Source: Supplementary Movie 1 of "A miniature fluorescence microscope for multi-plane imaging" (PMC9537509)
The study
The authors build a light, head-mounted one-photon microscope with an electrically controlled liquid lens that can change the focal plane between frames, and test it in freely moving mice.

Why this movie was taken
It shows the first 50 s of one representative open field trial. Neurons in the medial prefrontal cortex of a C57BL/6J male mouse express the calcium sensor GCaMP7f (brighter when calcium rises) and are viewed through an implanted 1 mm GRIN lens. Recording was at 10 frames per second, with the focus alternating every frame between two planes set 58.3 µm apart, so each plane is sampled every other frame. The video is background-subtracted, with grey-white signal. Left: unparsed video, both planes alternating, with both cell maps. Middle: plane 1 only, green outlines. Right: plane 2 only, red outlines. Outlines are fixed maps of neurons extracted by software from each plane's recording. Clock in seconds; scale bar 100 µm.

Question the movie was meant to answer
What neuronal calcium activity is seen at each of the two focal depths, and how do the two planes compare?

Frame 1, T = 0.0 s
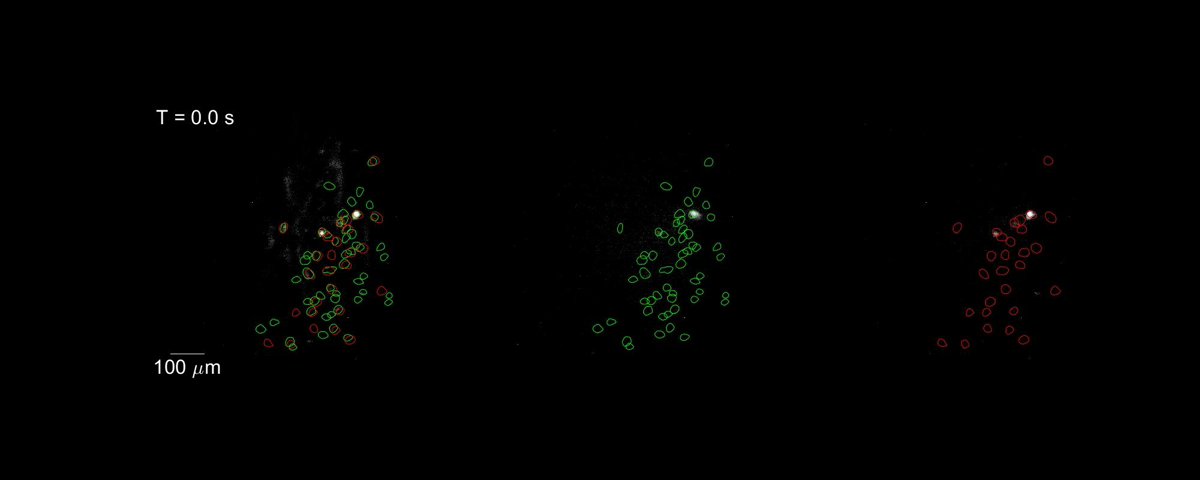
The medial prefrontal cortex of an awake, freely exploring mouse is a network of excitatory pyramidal cells and local inhibitory interneurons, known from other work to help guide exploration and weigh risk. When one of these neurons fires, voltage-gated channels admit calcium, which binds the calmodulin part of GCaMP7f and brightens the soma. Pumps and exchangers then clear the calcium, so the signal outlasts the spikes and reports bursts better than single ones. The experiment asks which neurons become active at two depths 58.3 µm apart, each sampled five times a second. The fixed maps hold more neurons in plane 1 than in plane 2, and many outlines nearly coincide, so some cells may be counted in both.

At the start the population is mostly quiet: nearly all mapped somata are dark, meaning calcium near baseline, not absent cells. One neuron is strongly active, compact in plane 2 but broader and dimmer in plane 1. It is probably a single cell nearer plane 2's focus, since one-photon imaging also collects out-of-focus light, though two stacked neurons remain possible. A second, weaker neuron is lit in plane 2 and barely in plane 1. The faint elongated streaks in the unparsed view match no mapped somata and are probably residual vessel or neuropil background.

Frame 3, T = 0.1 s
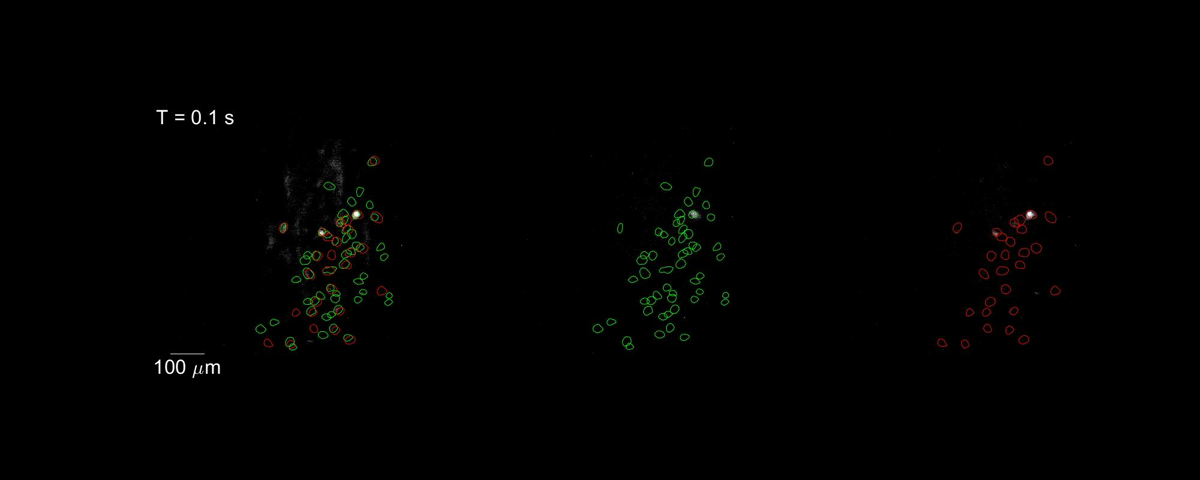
The same small set of neurons stays active, and no additional mapped neuron clearly switches on. That is expected over a tenth of a second: in other work, GCaMP7f signals from firing neurons take a few hundred milliseconds or more to fade, so calcium raised earlier still lights these somata. In plane 2 the strong neuron and its weaker companion hold nearly steady, each slipping by about a tenth.

In plane 1 the broad signal at the strong neuron's position dims by about a third. Calcium may be starting to clear there, but a small movement or background subtraction could do the same. Plane 2 shows only a slight fall, though its bright soma may be near display saturation and so understate one; this does not settle whether one cell or two is involved.

In the unparsed view both neurons fade and return within this interval as focus swings to plane 1 and back, which is a change of depth, not of firing. The elongated streaks go and return with them, supporting fixed, depth-specific background tissue.

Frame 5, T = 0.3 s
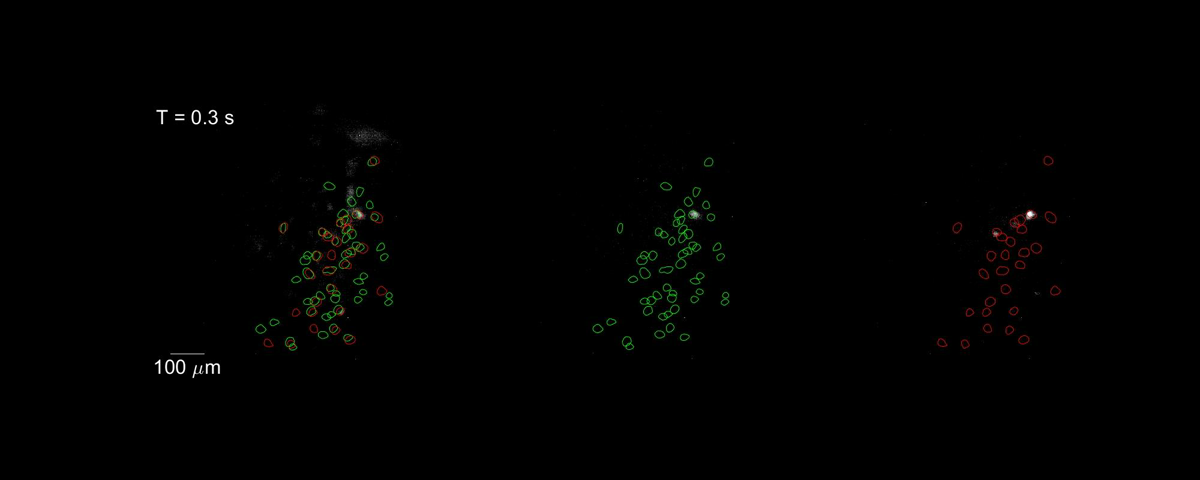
Nothing new can be read about the neurons here, because the images shown at 0.2 and 0.3 s repeat those shown at the start; only the clock advances. The active set is therefore the same by construction: the strong neuron and its weaker companion with raised calcium in plane 2, and no other mapped neuron lit. The apparent rebound and second dip of the broad plane 1 signal are the first samples played again, so they do not show calcium re-entering the cell, and the dimming seen at 0.1 s is neither confirmed nor weakened.

The unparsed view does show the plane 1 focus, where the strong neuron turns broad and dim and its companion disappears while both stay lit in plane 2; this is a change of depth, and the cells have not fallen silent. The long streaks give way to different diffuse patches outside most mapped somata, as expected if each depth has its own residual vessel or neuropil background.

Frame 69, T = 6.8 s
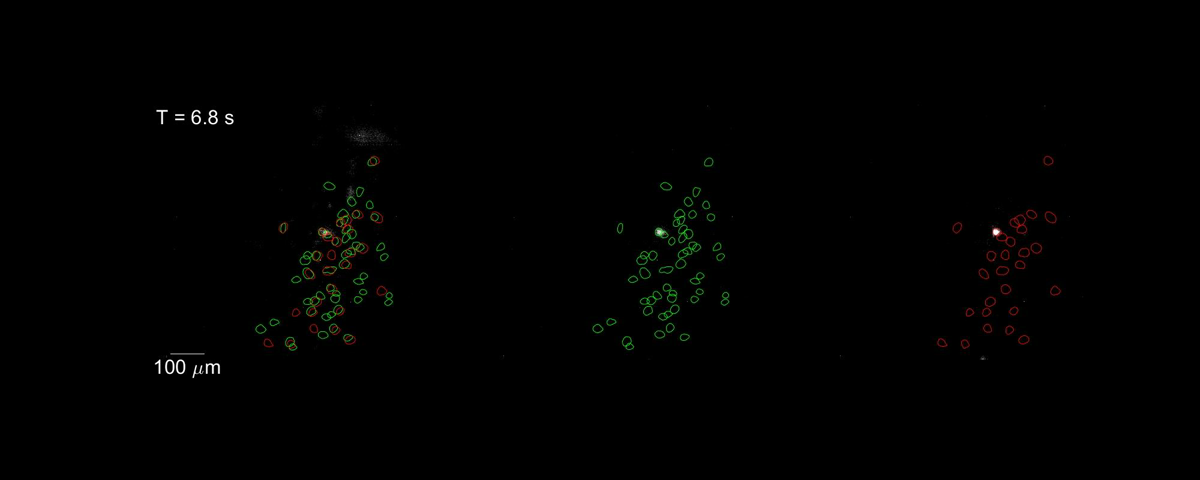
The first active neurons fall silent and others take brief turns, so activity here is sparse and staggered rather than sustained. The strong neuron dims steadily and is almost dark by 2.1 s, as expected when firing slows and pumps clear calcium from the soma. By 1.4 s two other neurons have brightened, one deeper in the cluster and one near its far edge, mainly in plane 2 and faintly in plane 1. A third, low in the cluster, bursts at 2.0 s about equally in both planes and is dark within a second. The population is then nearly silent until 6.4 s, apart from a flash of a few tenths of a second in a low neuron at 4.8 s, only in plane 2, and one faint soma at 5.7 s.

By 6.8 s the former weak companion has lit up strongly in both planes, after having gone dark, so it has probably fired a new, stronger burst. Its outlines nearly coincide, so this is probably one cell whose light reaches both focal planes when it is bright enough. What drives each burst cannot be told without the mouse's behaviour.

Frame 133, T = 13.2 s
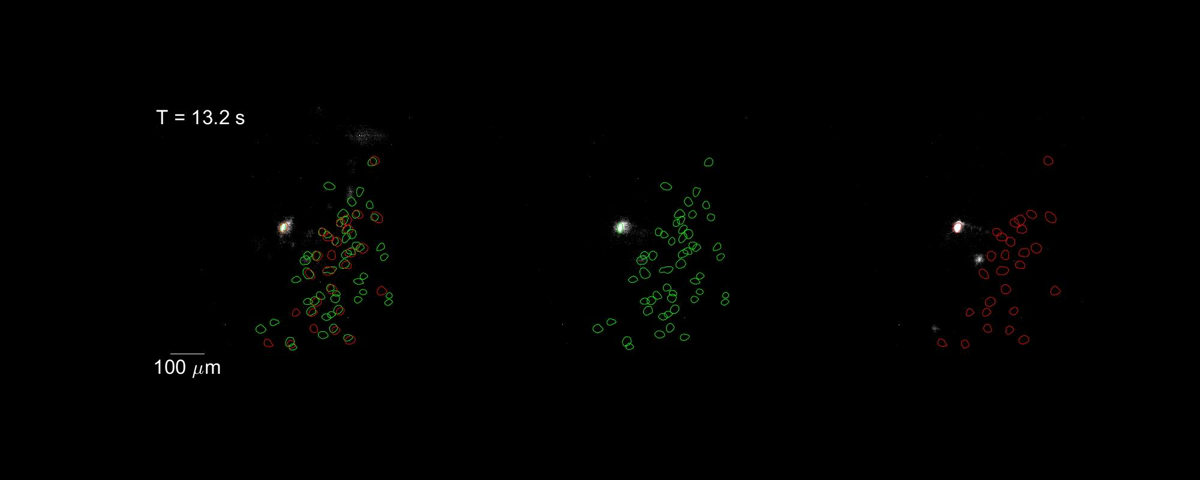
The population plays out another sparse sequence of mostly solitary bursts, until a few neurons light up together. The former companion peaks near 6.9 s, fades by 7.9 s and is near baseline by 8.9 s, consistent with less firing and continuing calcium clearance. A neuron at the cluster's lower margin flashes at 7.1 s in both planes, one on the far side is bright at 7.9 s in plane 2 but dark by 8.9 s, and a mid-cluster soma flickers at 9.3 s, slightly brighter in plane 1. Little else is active until 12.8 s.

By 13.2 s the isolated neuron beside the cluster has switched on strongly, compact in plane 2 and broader in plane 1, so probably one cell seen at both depths. The haze reaching toward the cluster could be neurites or scattered light. Two fainter neurons light with it in plane 2, perhaps through shared input, though one coincidence cannot show that.

These two, and the 7.9 s neuron, lie on plane 1 outlines yet shine brighter in plane 2, while the 9.3 s neuron does the reverse, brighter in plane 1 on a plane 2 outline. The larger plane 1 map therefore need not mean more neurons at that depth.

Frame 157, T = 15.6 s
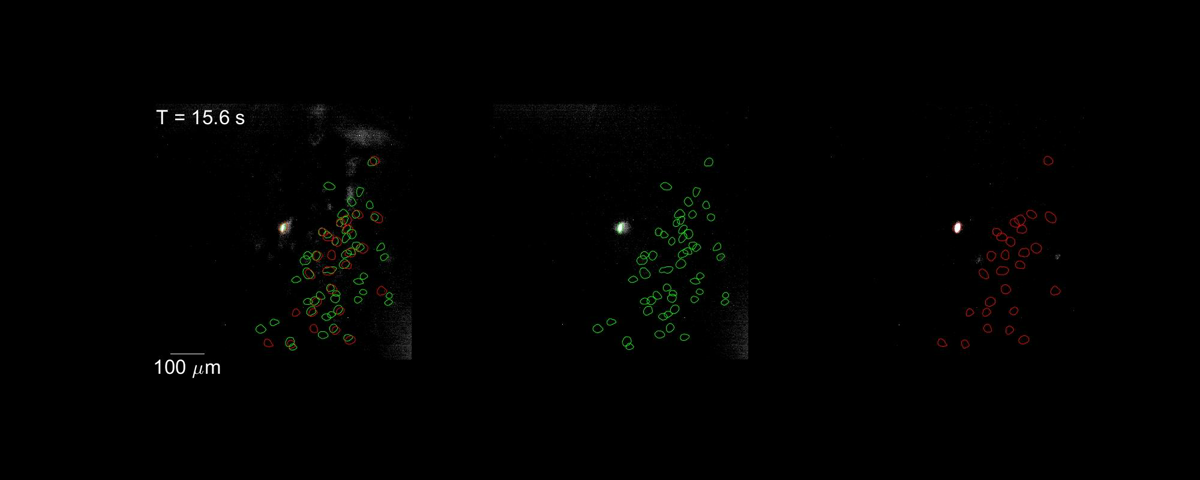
The isolated neuron passes the peak of its burst and begins a slow decline, while the two neurons that lit with it fall back sooner. Its signal is broadest in both planes at about 13.6 s, then contracts toward the soma through 15.2 s, as expected if firing slows and pumps lower calcium. The core stays bright in plane 2, so some spiking may continue, or the display may be saturated and hide the early decay.

The haze reaching toward the cluster disappears by 14.0 s, so it rises and falls with this burst. Thin neurites can clear calcium faster than a soma, but weak scattered light would also drop out of view first.

Of the two companions, the farther one is dark by 14.0 s and the nearer is barely visible by 14.8 s. From then a faint neuron shows at the far side in plane 2, again on a plane 1 outline. The wide brightening at 15.6 s reaches the field edges and is probably movement or imperfect background subtraction, not population firing.

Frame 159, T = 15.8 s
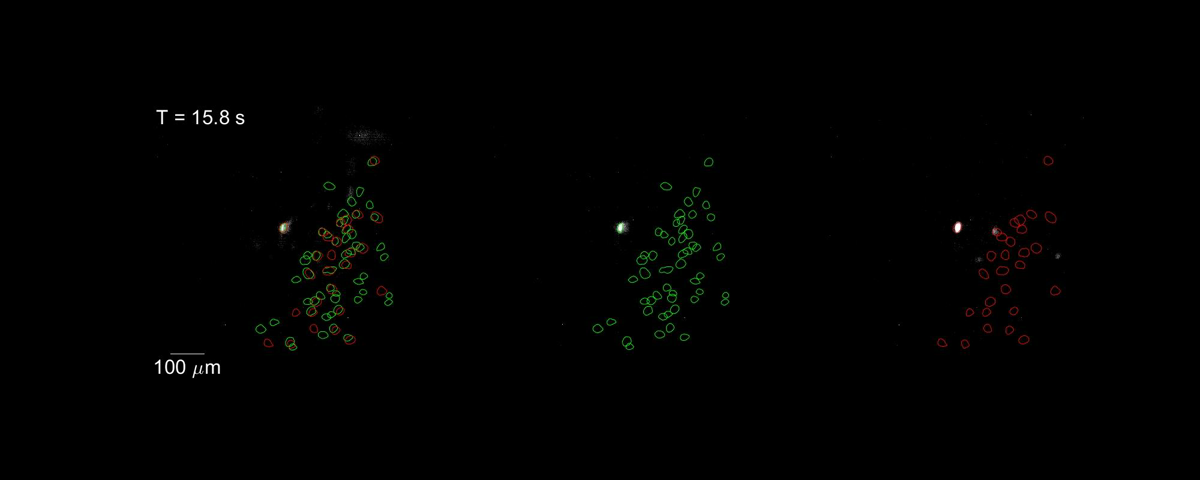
The former weak companion, which sits at the edge of the cluster facing the isolated cell, appears to begin a third calcium rise after its activity at the start and at 6.8 s. It is barely detectable in the unparsed view at 15.7 s, then clearly lit in plane 2 at 15.8 s, on a mapped outline that nearly coincides with one in plane 1. A rise this quick fits calcium entering during a short run of spikes and binding GCaMP7f, which in other work responds within about a tenth of a second. Plane 1 shows nothing there yet, probably because the signal is still too weak to be seen out of focus. With so few samples, a brief fluctuation remains possible.

The isolated neuron keeps its calcium high, with no clear further decline. The faint far-side neuron and the nearer companion of its 13.2 s burst persist weakly in plane 2.

The wide edge glow appears in plane 2 at 15.7 s and is gone from both planes by 15.8 s while these neurons stay lit, supporting movement or background rather than population firing.

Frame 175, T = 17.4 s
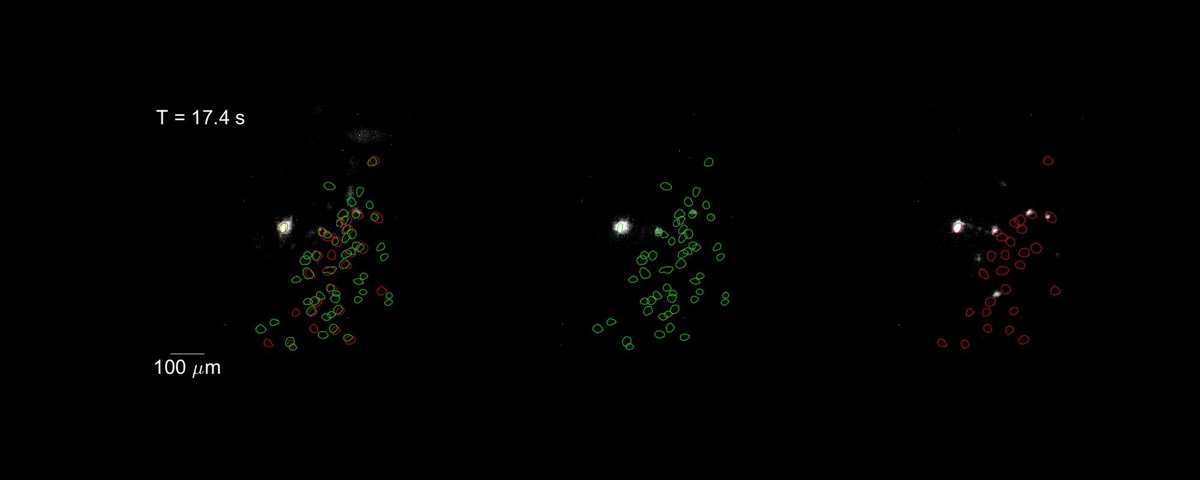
The edge neuron's rise proves to be a real burst, and several neighbours join it, giving the densest activity so far. By 16.1 s its soma is bright in both planes, and a neuron on the cluster's far upper margin has begun to light. That cell and the nearer companion, which fires again and more strongly than at 13.2 s, peak around 16.3 s, then fade over the next second as calcium is presumably cleared faster than it enters; the edge neuron dims more slowly. Shared input or local excitation could stagger them this way, but so could chance.

The isolated neuron then appears to fire a second burst. Its signal broadens in plane 1 at 17.1 s and in both planes by 17.4 s, while plane 2's saturated core hides the size of the rise. A thin haze toward the cluster returns with it, as at 13.2 s, making a neurite somewhat more likely, though scatter remains possible.

By 17.4 s the top neuron that was strong at the start has fired again, and a lower neuron has lit with it in plane 2; only the top neuron shows faintly in plane 1.

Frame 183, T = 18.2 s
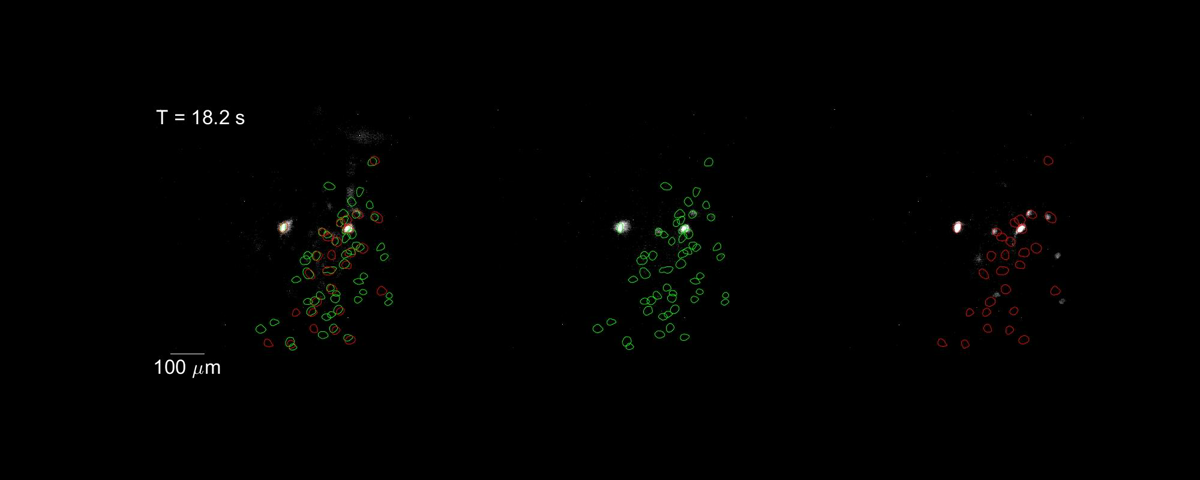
A neuron in the upper part of the cluster fires a new burst while most of the earlier group winds down, so activity again passes from cell to cell. Its soma is faint at 17.8 s and bright in both planes by 18.2 s, a rise over a few tenths of a second that fits calcium entering during a run of spikes. Its outlines nearly coincide, so this is probably one cell bright enough to reach both planes.

The isolated neuron's second burst is subsiding: its signal shrinks and dims in plane 1, and the haze toward the cluster fades with it, while plane 2's core still looks saturated. The edge neuron and the lower neuron also dim, the lower one to about a third of its 17.4 s signal, as expected once clearance outpaces calcium entry. The top neuron keeps rising to a peak near 17.8 s before it too begins to fall, so its burst lasts a little longer than theirs.

Two far-side neurons brighten weakly in plane 2, one from about 17.7 s and the other by 18.2 s. Both lie on plane 1 outlines, so the two maps again do not cleanly separate cells by depth.

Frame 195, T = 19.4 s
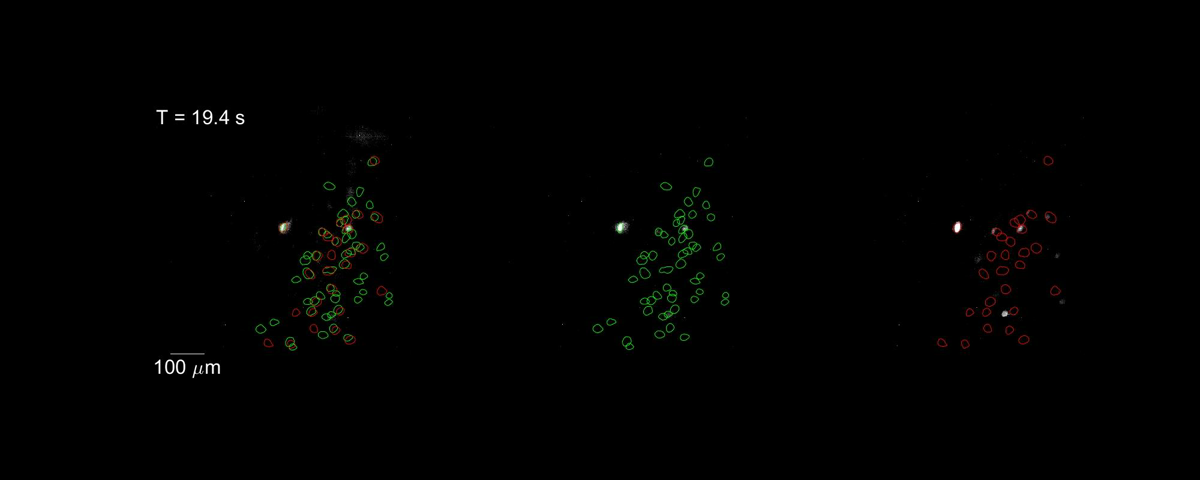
The upper cluster neuron's burst passes its peak, and its calcium begins to clear: its soma is brightest around 18.2-18.4 s, then shrinks and dims in both planes to roughly 40% of that signal by 19.4 s. A decline of about a second fits pumps and exchangers removing a large calcium load, perhaps slowed by a few remaining spikes. The edge neuron also fades, the top neuron is almost dark by 19.4 s, and the earlier lower neuron is gone by about 19.0 s. Of the two far-side neurons, the lower one strengthens briefly around 18.6 s, then weakens.

As these decline, a neuron low in the cluster switches on: dark in plane 2 at 19.0 s, it is bright at 19.2 s and still lit at 19.4 s, suggesting abrupt spiking. Plane 1 shows only a faint trace there, yet the cell best matches a plane 1 outline, another mismatch between map and activity. It is probably the cell that flashed at 4.8 s.

The isolated neuron fades only slightly, in plane 1, so it may still be firing.

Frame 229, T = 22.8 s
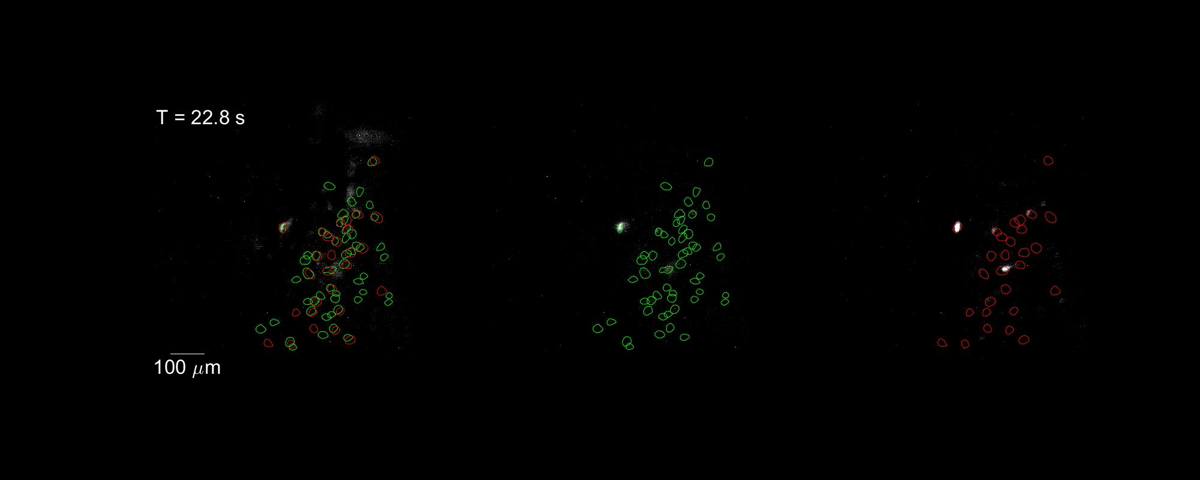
Activity passes from the upper cluster to its middle, again through short, staggered bursts. By 20.0 s the top neuron has fired again in both planes and the edge neuron brightens, while the upper neuron's decline pauses. Shared input could recruit these neighbours together, but chance remains possible. The upper neuron then fades and is dark by about 21.2 s, while the top and edge neurons stay weakly lit through 21.7 s, as expected when calcium clearance outpaces entry. The low neuron's burst also ends, and a neuron above the cluster, on a plane 1 outline, lights weakly in plane 2 around 20.6 s.

Between 21.7 and 22.2 s a mid-cluster neuron switches on, compact and bright in plane 2 but diffuse in plane 1, and it is still lit at 22.8 s. Its outlines nearly coincide, so this is probably one cell nearer plane 2.

The isolated neuron stays bright in plane 2, but its plane 1 signal falls by almost half by 21.5 s and then partly recovers by 22.4 s, probably through renewed firing, though a small focus change could contribute. In the unparsed view its haze comes and goes with focus, appearing at plane 1, so it need not track firing alone; a neurite at that depth or defocused light could explain it.

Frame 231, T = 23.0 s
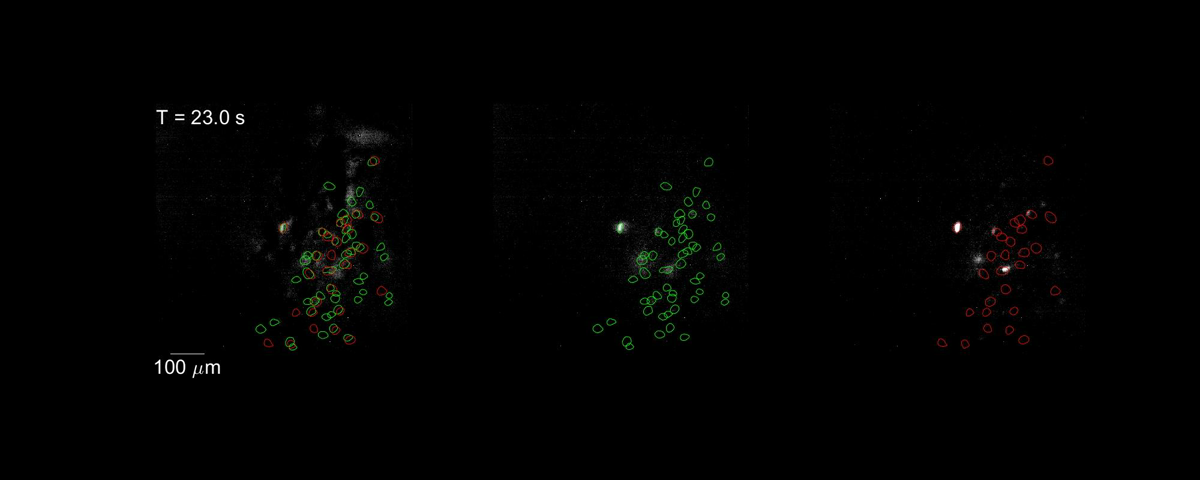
The nearer companion of the isolated neuron's 13.2 s burst, on the cluster's side facing that cell, appears to begin a new calcium rise. Its site is dark at 22.8 s. By 22.9 s plane 2 shows a small bright core in a halo, while plane 1 shows a wider, dimmer glow over two overlapping outlines. The unparsed view shows signal there at both focal settings, at 22.9 and then 23.0 s. This speed fits calcium entering during a short run of spikes. The cell was also compact in plane 2 in its earlier bursts, so its soma is probably nearer that plane, and the halo is scattered light or nearby neurites. Plane 2 has no outline there, so this is another mismatch between map and activity.

The background also lifts across the field, about doubling the distant streaks, so movement or imperfect subtraction may add to the glow but would not readily explain its local core. The isolated and mid-cluster neurons hold their calcium, and the edge and top neurons remain weakly lit. With about one new sample per depth, whether this rise becomes a full burst is still open.

